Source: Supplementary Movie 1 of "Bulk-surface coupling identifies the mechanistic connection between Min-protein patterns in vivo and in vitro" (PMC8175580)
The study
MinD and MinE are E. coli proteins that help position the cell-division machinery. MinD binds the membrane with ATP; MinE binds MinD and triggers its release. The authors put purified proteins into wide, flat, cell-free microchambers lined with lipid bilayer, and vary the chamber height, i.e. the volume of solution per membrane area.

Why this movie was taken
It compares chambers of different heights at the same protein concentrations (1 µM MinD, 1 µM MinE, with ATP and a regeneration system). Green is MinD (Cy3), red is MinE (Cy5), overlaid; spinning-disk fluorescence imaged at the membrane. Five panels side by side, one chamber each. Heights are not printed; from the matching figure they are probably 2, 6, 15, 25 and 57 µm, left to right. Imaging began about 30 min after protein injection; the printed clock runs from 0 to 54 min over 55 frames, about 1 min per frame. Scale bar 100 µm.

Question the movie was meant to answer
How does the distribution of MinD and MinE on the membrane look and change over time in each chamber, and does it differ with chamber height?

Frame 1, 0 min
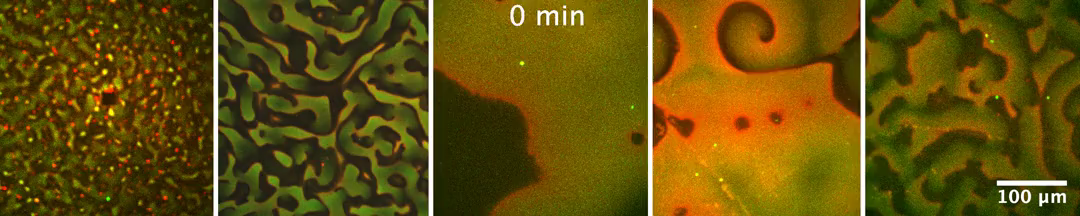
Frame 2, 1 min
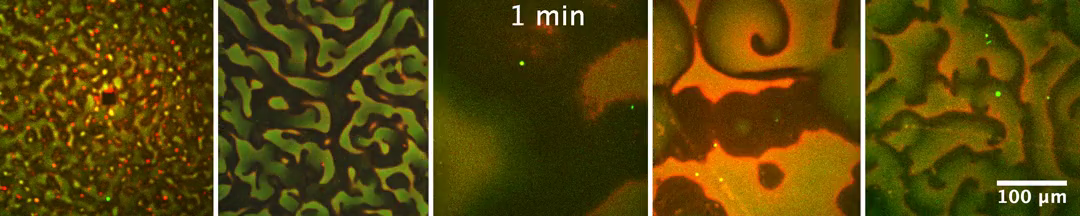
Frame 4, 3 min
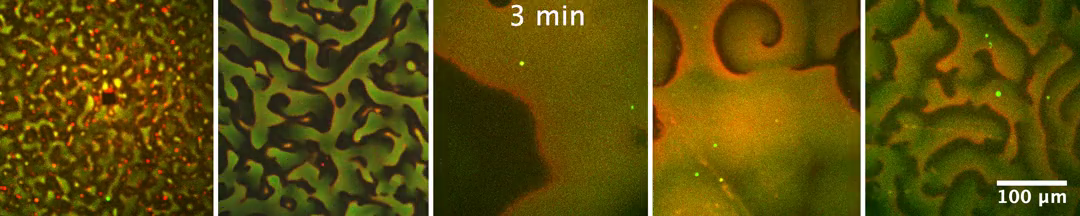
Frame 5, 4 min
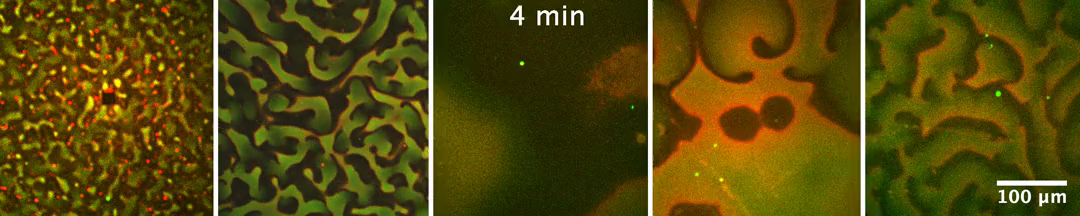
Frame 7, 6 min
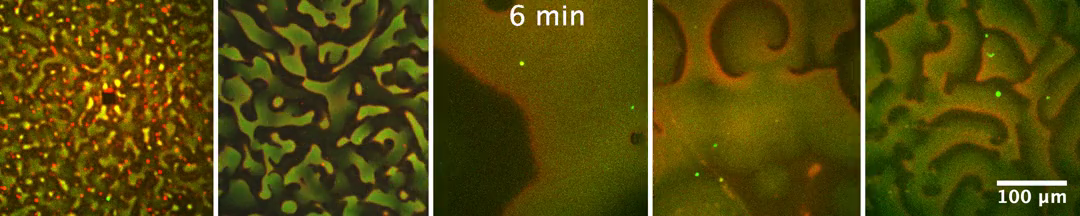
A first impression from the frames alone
Min cycle slows three- to fourfold while the late wavelength stays nearly constant. Frames: rounds lengthen from about 3 min to about 10-11 min. Late release rims slow from about 25 to 13 µm per minute, yet from 35 to 54 min their spacing stays near 175-180 µm and bound and cleared phases stay about equal. The fourth chamber slows only modestly and the tallest not visibly. Inference: length scale and tempo are set separately. Geometry, bulk diffusion or a wave source at the field edge may fix the length, while a slowly changing chemical pool (active MinE, ATP, fluorophore-damaged protein) fixes the tempo. Simple ageing shared by all chambers does not predict such selective slowing. The background does not mention ageing as a variable.

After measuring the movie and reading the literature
Min cycle slows in many thin chambers
Over about an hour the bacterial Min protein cycle slowed by at least a fifth in 11 of 17 scored fields from 6-25 µm high chambers, more than threefold in one of them, but in none of 5 fields from 57 µm chambers; the cause was not tested.

No movie changes protein supply, light or humidity, so the cause of the slowing is untested. What follows separates what is seen from what is inferred.

Seen: in the middle chamber the Min cycle lengthens smoothly from 3.3 to 10.8 minutes within 55 minutes, in both channels and across the field. Time-shuffled frames fit far worse, and MinE follows MinD in the right order from the start, so slow filming does not make the trend.

The constant wavelength is weaker. It first falls from about 400 to 190 µm, then changes little for less than two cycles. The source paper describes such motion as phase waves: neighbouring spots oscillate slightly out of step. If all slow alike, the pattern freezes and no separate length rule is needed. This is only approximate, because the right side still cycles 6-8% slower than the left near the end.

Selectivity is real but different from the first report. The second chamber nearly doubles its period and the fourth gains 45%. The tallest seems to slow, but there MinE appears before MinD and the waveform is reversed. The likely reason is a wagon-wheel effect: one image a minute catches a cycle near 1.6 minutes and plays it backwards.

Under one rule for all tiles, 11 of 17 scored fields from 6-25 µm chambers slow by at least a fifth, against 0 of 5 at 57 µm (copies removed). Six thin fields do not, five of them at a MinE:MinD ratio of 2. The 2 µm fields could not be scored, and some fields may share a chamber. So the claim covers 6-25 µm chambers mainly at other ratios, and 57 µm chambers.

Inferred: something is lost or altered at the walls and tall chambers buffer it. Loss of active MinE fits the 15 µm series and the growing red specks, but a 25 µm chamber at ratio 3 slows when MinE loss should quicken it, and specks fall in the second panel while it slows. Evaporation remains open; light damage and ATP exhaustion fit less well.

The source paper displays the drift in Fig. 1C; I found no comment on it in Figs 1, 3, 4, Supplementary Figs 1, 9, 10 or the passages read. A later paper notes wave slowing with experiment duration in a no-flow control. What remains is a height-linked case of a known nuisance, plus a warning that some fast waves may play backwards.

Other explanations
1. Evaporation through the PDMS roof (about 15%, inferred): scales with area per volume; no humidity data, 2 µm panel not visibly slowing.
2. Light damage (about 12%, inferred): dose accumulates; dose per molecule should not fall steeply with height, yet 0 of 5 at 57 µm slow. Light dose was not varied.
3. ATP or regeneration running down (about 8%, inferred): 5 mM ATP plus 4 mM PEP for 1 µM MinD; bound fraction steady.
4. Slow relaxation of the pattern without chemical change (about 15%): phase gradient builds; but the local period at all sites more than triples.
5. Height is a stand-in for E:D or pattern type (about 20% as a contributor): at E:D 2 only 1 of 6 thin fields slows; but at other ratios 10 of 11 thin versus 0 of 4 tall.
6. Sampling artefact: under 3% for the middle panel. For the tallest panel aliasing is about 90% likely; indecisive evidence is that Movie 9/Fig. 4D at 51 µm gives about 13 frames per cycle, about 2.2 min only if 35 frames span the 350 s bar, between the aliased and corrected values.
7. Separate mechanisms for length and tempo (reader; about 10%): wavelength halves over the movie and the plateau is under two cycles.

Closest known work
Nearest: PMC9883515 (Directing Min patterns with bulk flow, 2023), opened at keyword passages. A no-flow control watched for the same time showed Min wave crests slowing. Same: slowing with experiment age. What is left as new: period against time, the height contrast (11 of 17 versus 0 of 5 fields), and the reversed playback of fast waves.
PMC8175580 (source), opened: kymograph shows the drift, not quantified in passages read.
PMC5217063 (confined chambers, 2016), opened at keyword passages: most patterns stable over about 10-min movies after more than 1 h incubation; no slow drift in passages read.
PMC6667215 (cell-sized confinement, 2019), opened at keyword passages: surface-to-volume and crowding; no ageing result in passages read.
PMC9388104, PMC5473585, PMC9177070, PMC8155659: not opened, openings in search results only. Older non-open papers were not searchable, so absence is weak evidence.

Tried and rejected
Aliasing of the middle panel (rejected by MinE/MinD order and smooth trend). Repeated frames (none). Shuffled control (low fit). Ageing equal in all chambers (0 of 5 at 57 µm). Constant wavelength over the whole movie (halves). Visible slowing of the tallest panel (aliased). Exact phase freezing (left-right period difference of 6-8% remains). Brightness as a protein measure (display normalised, reference specks saturated). Automatic search for copied fields did not list the known panel 5 copy, so it cannot prove independence. Movie 9 (35 frames, interval unknown). Tiles failing the rule, reported as unscored: all 2 µm fields, several low-E:D oscillations including 6 µm E:D 1 (x0.94) and 8 µm E:D 1 (x1.37), and tiles too short.

